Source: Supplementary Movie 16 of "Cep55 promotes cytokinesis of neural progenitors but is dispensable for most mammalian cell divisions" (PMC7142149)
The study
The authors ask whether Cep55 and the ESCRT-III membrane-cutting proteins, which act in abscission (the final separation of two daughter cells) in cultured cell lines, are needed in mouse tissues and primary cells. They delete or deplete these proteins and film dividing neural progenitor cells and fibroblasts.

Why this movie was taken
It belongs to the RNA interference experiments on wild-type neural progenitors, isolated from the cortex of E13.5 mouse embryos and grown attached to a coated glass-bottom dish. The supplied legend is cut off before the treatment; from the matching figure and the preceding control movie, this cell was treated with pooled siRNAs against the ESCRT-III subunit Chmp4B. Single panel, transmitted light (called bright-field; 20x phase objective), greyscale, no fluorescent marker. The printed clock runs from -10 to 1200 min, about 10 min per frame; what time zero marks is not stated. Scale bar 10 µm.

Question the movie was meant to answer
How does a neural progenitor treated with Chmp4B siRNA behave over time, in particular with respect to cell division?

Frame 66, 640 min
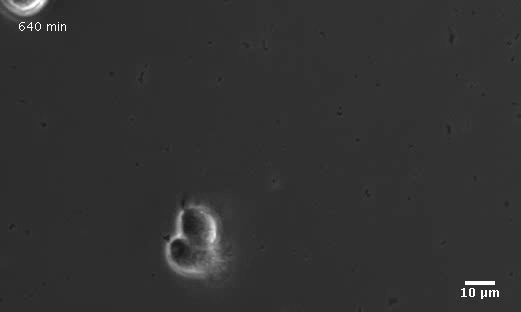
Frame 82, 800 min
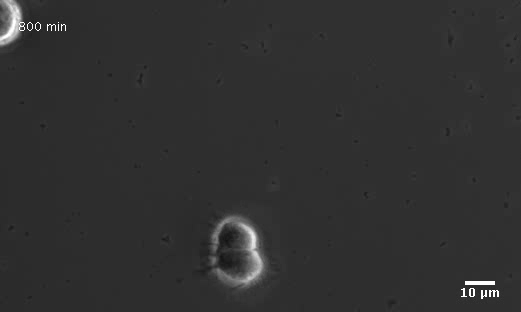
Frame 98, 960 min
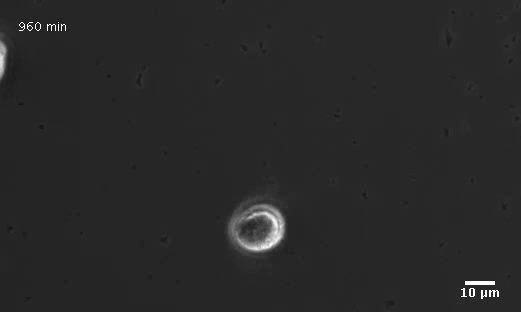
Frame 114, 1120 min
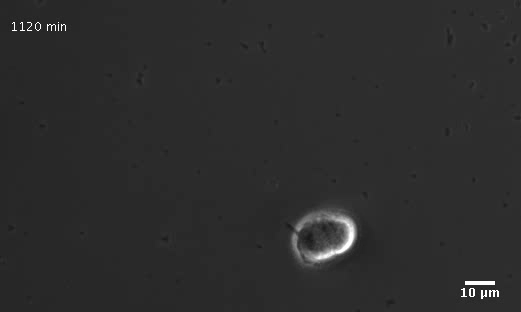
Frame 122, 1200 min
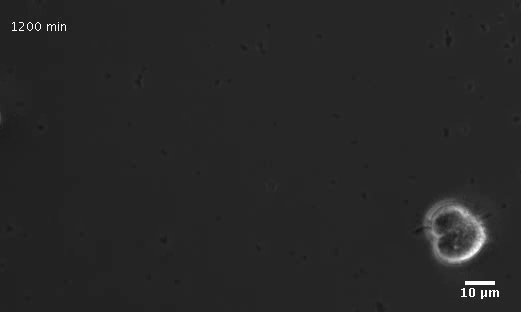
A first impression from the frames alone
The pair changes state at about 940 to 960 min: the internal boundary disappears for the rest of the movie. Seen: before 940 min, every merged outline opened again into two bodies or a sharp boundary within roughly an hour (for example 400 to 430, 530 to 540 and 780 to 800 min). A boundary is crisp at 920 min. From 950 to 1200 min none crosses the body, although notches and lobes return. Inference: the membrane interface, or a narrow connection in it, may have regressed many hours after furrowing, giving one binucleate cell. Abscission failure is usually pictured as either early regression or a lasting bridge, so collapse after about 15 h would be a third outcome. The alternative is one sister lying over the other for longer, since bright-field would not show a horizontal interface.

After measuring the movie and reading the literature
Joined sister cells lose their visible dividing line
In one film of one pair of sister brain progenitor cells treated to block final separation, the pair rounds up after about 15.5 hours and a full dividing line is no longer seen, but the film cannot show whether the cells merged, and the paper already classes this same cell as binucleated/abscission failure.

Whether a membrane disappears cannot be tested here: the film has no membrane, nuclear or dye marker, and this is one event in one pair in one movie.

The film follows one neural progenitor treated with siRNA against Chmp4B. It furrows at about 20-60 min, and its daughters stay together for the rest of the film, repeatedly pulling apart into two bodies and packing back. The first reader proposed that at about 940-960 min the internal boundary is gone for good.

The change is there in part. A thin line fully crosses the body as late as 930 min, and I see none as complete in the 26 later frames. Median aspect ratio falls from 1.29 to 1.14. But partial divisions return in at least 4 of those 26 frames, including a bright cleft between two lobes in the last one. A two-body index drops from 23/41 frames to 2/26 at its best threshold, yet circular-shift tests give p of 0.06 to 0.21, for a date chosen after viewing.

Two readings remain close. I slightly favour compaction or overlap hiding the interface (about 52%): the pair's earlier roundest frames also mostly read as one body, an almost undivided disc at 790 min is a sharply divided pair 10 min later, and the one Cep55-knockout cell in Movie 3 stays mostly round for about 8 h, then shows two halves. A reviewer called that cell binucleate and attempting cytofission, so it warns only that a missing line is unreliable. Measurements against compaction: two-body frames fall even at matched aspect ratio, 16/45 to 2/26, and halo fraction hardly changes. I therefore give late regression about 36%. Cause and mechanism are untested.

The proposed 'third outcome' is not new. The source paper shows this cell in Fig. 7e as 'Binucleated/abscission failure', defines abscission failure in fibroblasts as regression after bridge formation, reports some Cep55-null progenitors connected for up to 53 h, and introduces ESCRT-III loss as severe delay followed by furrow regression. Late bridge regression is also described in re-adhering fibroblasts (PMC6702736). All that might be new is the time, about 15.5 h, in one cell. Low interest.

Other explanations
(1) Late regression of the furrow or of a remaining narrow connection, giving one binucleate cell (about 36%). For: the matched-shape fall, the long absence of a full line, no clean two-body form again, and the authors' class for this cell. Against: no nuclei or membrane visible; lobes and a cleft return; the shift test is not significant (p 0.06-0.21). A binucleate cell can make lobes too.
(2) Furrow had regressed earlier, for example at 370-420 or 480-530 min, and later boundaries are cytofission-like re-furrowing (about 8%). For: a reviewer read Movie 3 this way and the authors changed the Fig. 5g legend. Against: crisp complete lines at 680, 800-810 and 890-930 min.
(3) Imaging artefact alone: display scaling, repeated frames or focus (about 4%). Against: flat background across the change, no near-identical neighbouring frames, debris still visible. A focus change on a taller cell is not excluded.

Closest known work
Nearest: PMC7142149 (source, opened). Same cell, same outcome class; its introduction gives delay followed by regression as known for ESCRT-III loss, and protracted bridging then binucleation for Cep55 depletion. Left as new: only a possible time of boundary loss in one cell.
PMC6702736 (opened, passages): detached fibroblasts keep a septin-stabilised bridge for more than 40 h; after re-adhesion most separate by cytofission and a small number become binucleate by bridge regression. Same: very late regression. Differs: fibroblasts, suspension, no ESCRT siRNA.
PMC7176721 (opened, passages): loss of ALIX, syntenin or syndecan-4 delays abscission with modest binucleation; no late-collapse timing found in the passages read.
PMC3376741 (opened, passages): CHMP4C mutants give multinucleate HeLa cells, scored in fixed cells.
PMC5823655 (title and abstract opening only): midbody components are lost after more than 3 h without adhesion; an alternative abscission driven by mechanical force.

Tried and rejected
Internal ridge strength: rose after 96 (0.23 to 0.45), opposite to the claim; rejected because it responds to halo. Adaptive-threshold neck index: not used alone; likely false positives at 105 and 121. Outline waist ratio: saturates near 1 for touching round bodies. Projected area as a fusion test: cannot tell fusion from contact. Nuclei in phase contrast: none resolved. Rounding as the full explanation: not supported by the aspect-ratio-matched comparison. Halo fraction: no clear rise, so thicker halo alone does not explain the change.

